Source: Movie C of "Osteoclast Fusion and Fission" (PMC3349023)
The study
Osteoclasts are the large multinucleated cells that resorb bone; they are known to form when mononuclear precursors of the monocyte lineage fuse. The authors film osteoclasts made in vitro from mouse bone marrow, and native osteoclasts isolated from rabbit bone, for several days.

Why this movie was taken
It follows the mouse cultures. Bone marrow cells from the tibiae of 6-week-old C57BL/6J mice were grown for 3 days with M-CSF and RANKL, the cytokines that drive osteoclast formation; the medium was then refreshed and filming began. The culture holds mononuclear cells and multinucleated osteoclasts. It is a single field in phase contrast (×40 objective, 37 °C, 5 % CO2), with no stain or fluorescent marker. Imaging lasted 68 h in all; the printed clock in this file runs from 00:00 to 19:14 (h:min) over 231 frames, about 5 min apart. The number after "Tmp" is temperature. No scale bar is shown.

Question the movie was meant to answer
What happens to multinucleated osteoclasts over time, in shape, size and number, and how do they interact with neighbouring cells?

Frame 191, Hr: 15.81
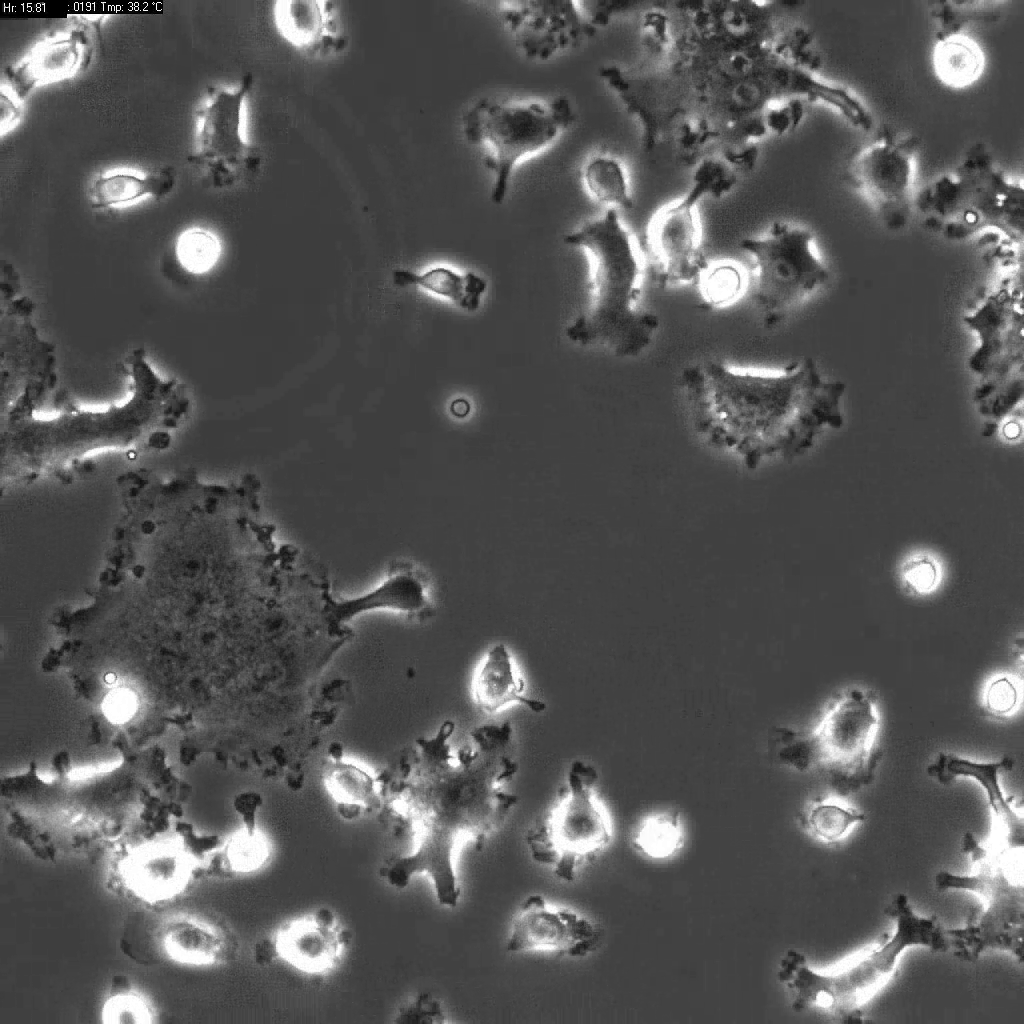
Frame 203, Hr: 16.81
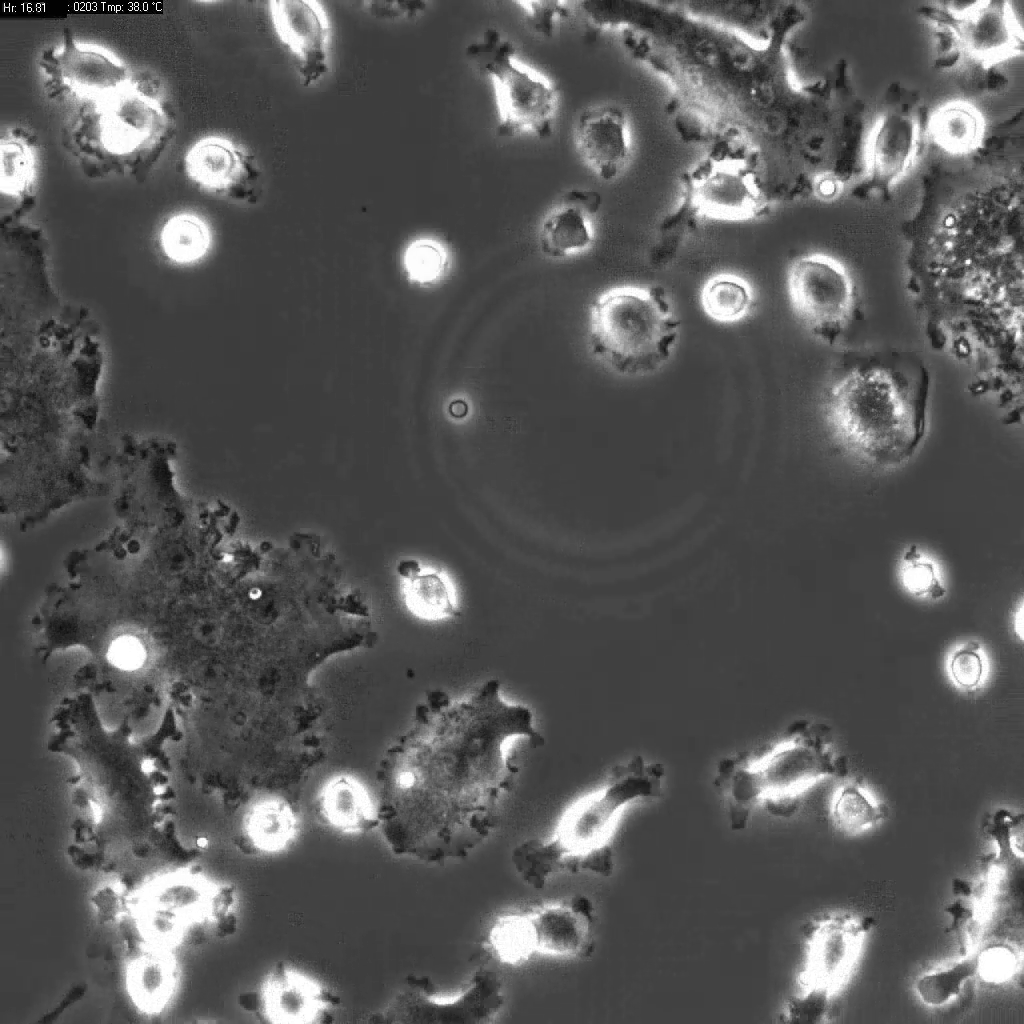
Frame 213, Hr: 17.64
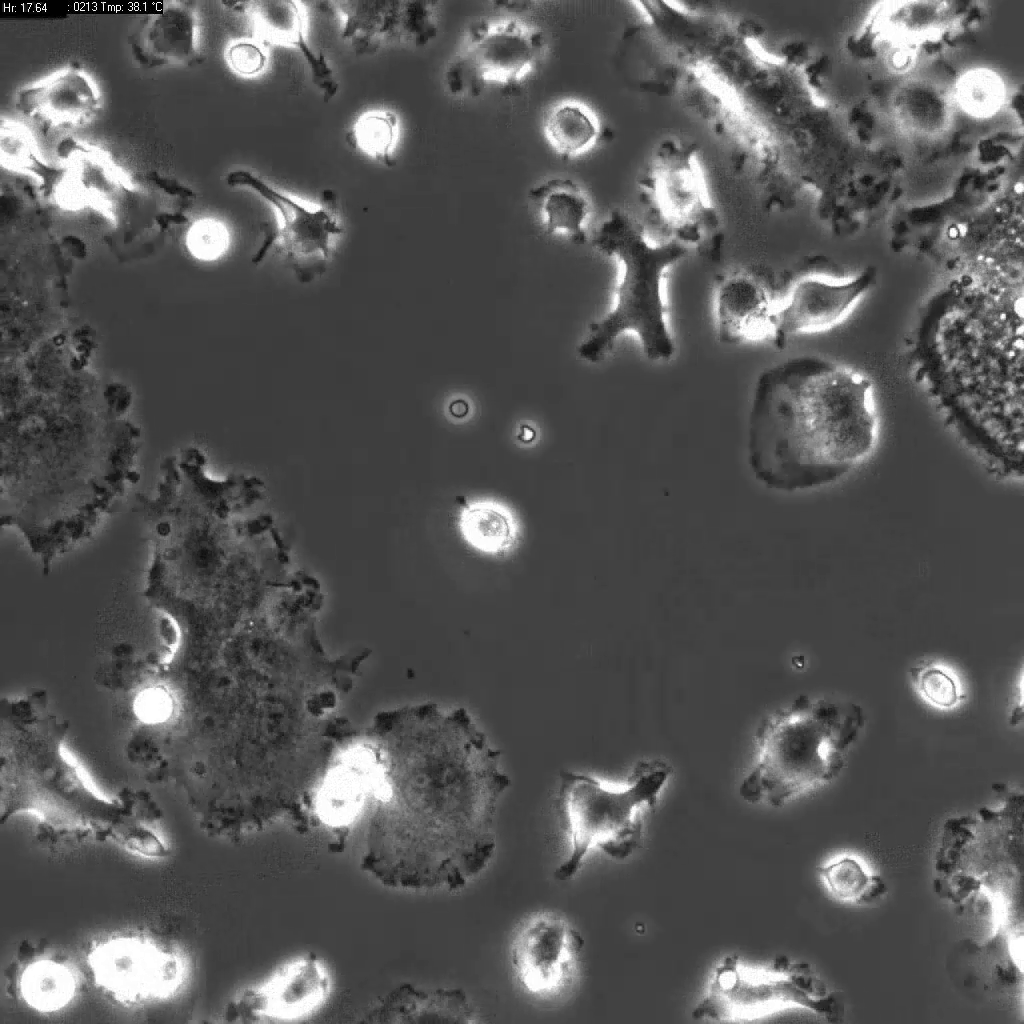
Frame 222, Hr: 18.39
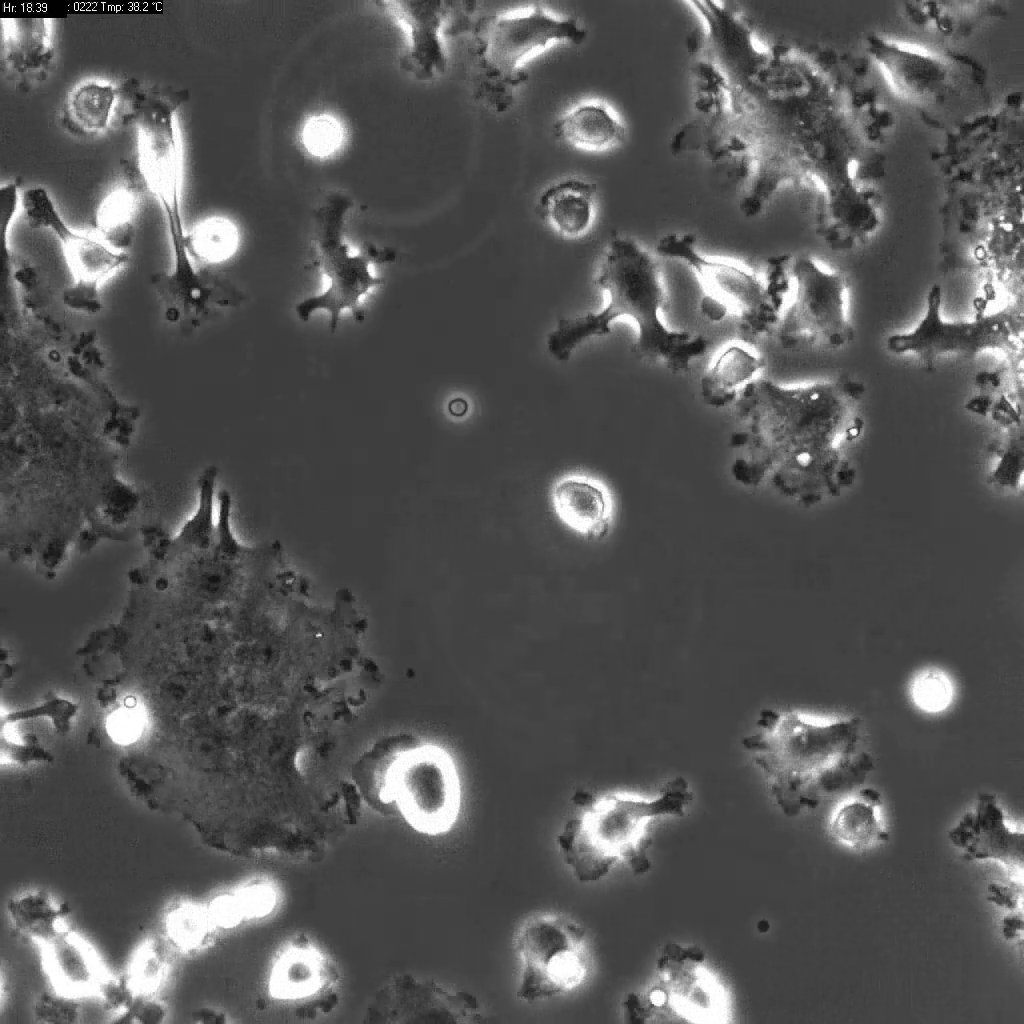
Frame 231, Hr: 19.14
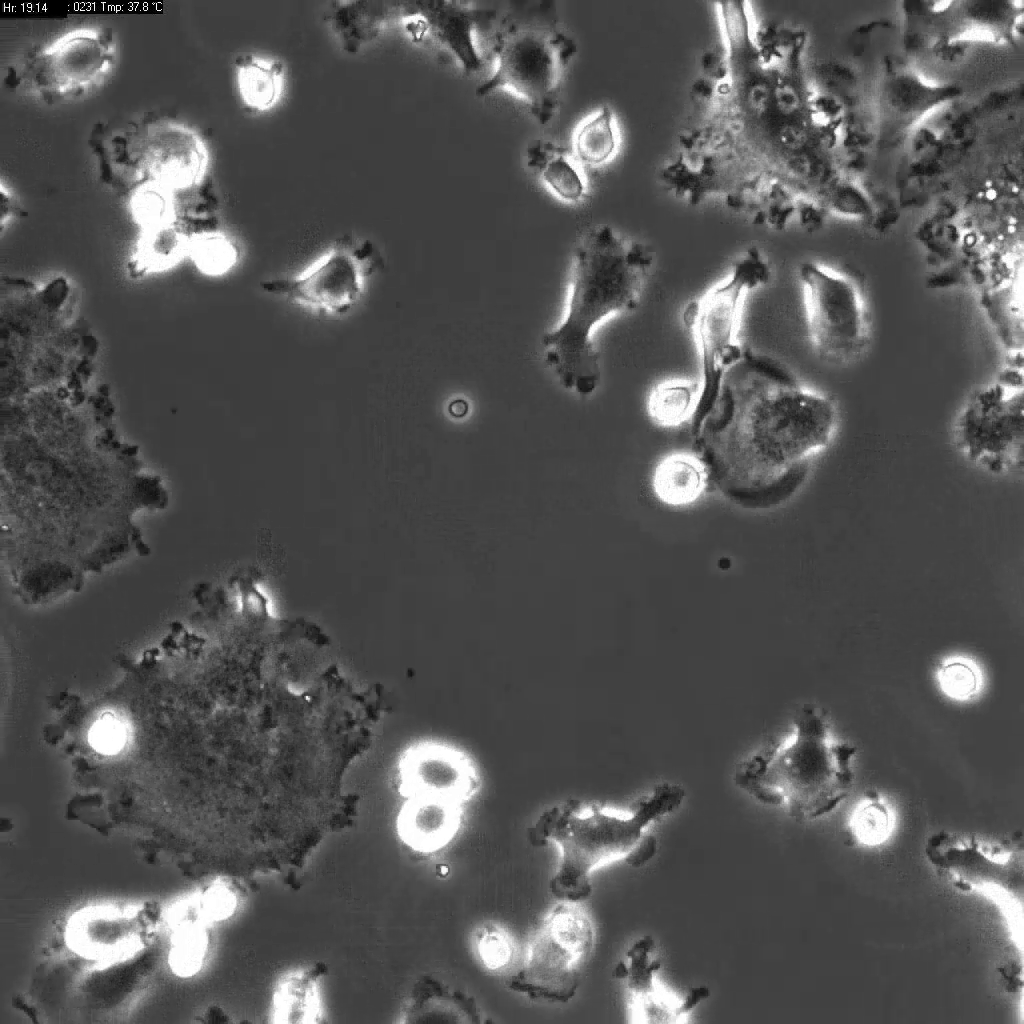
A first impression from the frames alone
A flat cell with apparently two nuclei rounds up and becomes two bodies. Seen: the flat neighbour, with apparently two nuclei around frames 213-217, is a thick haloed body at frame 222, a sphere at frame 224 and two apposed similar bodies at frame 231. Established: multinucleated osteoclasts are generally held to be post-mitotic, while precursors in these cultures proliferate. Inference: it may be a cycling binucleate precursor completing a later division. That would mean nuclear number alone does not identify a committed osteoclast, and that multinucleation can be undone by division. At frame 224 a small bright knob sits on one side of the sphere, so a bleb or an attached small cell needs excluding.

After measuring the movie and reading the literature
One two-nucleus cell in osteoclast culture divides
One flat cell that appears to hold two nuclei, in a mouse osteoclast culture, rounds up and splits within about half an hour into two equal bodies; a 2015 paper already filmed and explained this kind of division in osteoclast precursors.

What cannot be tested comes first. There is no DNA or osteoclast marker, the saturated halo hides any chromosomes, and the file ends about 15 min after the split. This is also one cell and one event.

Within those limits the event is real. A flat cell beside the large mid-field osteoclast shows two adjoining nuclear outlines in most frames from 202 to 220. In all four frames profiled, a dark dip separates them and is absent from nearby cytoplasm. One outline has two bright spots, so a third nucleus is not excluded. The cell retracts at 221, is a smooth sphere from 223 to 227, is cleaved at 228 and is two equal spheres at 229. The diameters, about 73 px before and 59 px each after, give a summed volume within about 4 % of the mother. At 230 and 231 the same measure fails (68 px each, then one peak), which I put down to halo changes as the margins move. The knob that worried the first reader is a granule already in the flat cell three hours earlier. A newcomer or a bleb is therefore very unlikely, and fragmentation by cell death is a minor rival.

The best explanation is mitosis with completed division in a two-nucleus cell that was still cycling. Seen are the outlines, the rounding and the equal split. Untested are mitosis itself, the content of the daughters, the identity of the cell and how it came to have two nuclei. No fusion is visible in the frames viewed from 185 on, but the cell is lost in a cluster before about frame 130.

Two searches found no other convincing case in this movie or in Movie A. They can miss divisions in clusters, and Movie B was only sampled.

The source paper's text and all eight figures describe fusion and bridge-type fission, not this. The literature has it already. PMC4751386 filmed mouse marrow cells under the same cytokines. Incomplete cytokinesis made binucleate cells, some of which later divided completely into mononucleate polyploid cells; division after fusion was seen once. So the first reader's main idea, a cycling binucleate precursor finishing a later division, is plausible here and already published. The wider claim, that multinucleation is undone, is not shown: the daughters' nuclei were never seen. What remains is one unremarked, label-free example of a known behaviour.

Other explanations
1) Second cell arriving: against, one isolated sphere at 227 and two smaller ones in its place at 228; below 2 %. 2) Bleb or knob growing: against, the knob predates rounding and is still visible beside both bodies; below 2 %. 3) Apoptotic fragmentation: against, two equal smooth bodies and a sudden furrow; for, follow-up of 15 min and size estimates that stop agreeing at 230-231; about 5 %. 4) One lobed nucleus or a vacuole read as a second nucleus: against, dark dip between outlines in 4 of 4 profiled frames and separate spots; for, phase contrast only; about 13 %. 5) Bridge-type fission as in the source paper: against, no bridge and full rounding; about 2 %. 6) Two nuclei made by fusion rather than failed cytokinesis: not excluded; about 30 %.

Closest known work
PMC4751386 (opened): Fucci mouse bone-marrow macrophages with M-CSF + RANKL, filmed every 5 min. Incomplete cytokinesis makes binucleate 4C cells, some re-enter mitosis, and some 'ultimately succeeded in undergoing cytokinesis and formed mononucleated polyploid cells' (its Fig. 4B, Movie 3; text and captions read, images not viewed). One 'cytokinesis after fusion' in its table of 145 fusions. Same: mouse marrow cells, cytokines, two-nucleus cell, completed division. Differs: here 3 days of preculture plus about 18 h, no marker, origin and ploidy unknown. Left as new: only one unremarked, label-free example. PMC13736475 (opened, passages): review, progenitors leave the cell cycle before fusion; osteoclast fission; the passages returned do not describe this division. Not opened, abstracts in a check only: PMC5355243 (bipolar mitosis of binucleate cells after asbestos), PMC2636893 (ploidy reduction in fusion-derived hepatocytes).

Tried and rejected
Registered average of nuclei: blurred, not used. First sphere-to-pair detector: 10 candidates in the main movie, 5 in Movie A; on viewing only frame 228 is a division. Looser detector: 43 hits in the main movie, 2 of them this event; the others viewed were edge changes, passing neighbours or clusters, including the five late ones (frames 206-221) now enlarged. Both detectors can miss divisions in clusters, so the count is not a rate. Tracking back to the origin of the two nuclei failed before about frame 130. Later hours of the recording are not in this file (clock ends at 19.14 h). How many other two-nucleus cells in the field did not divide was not counted.

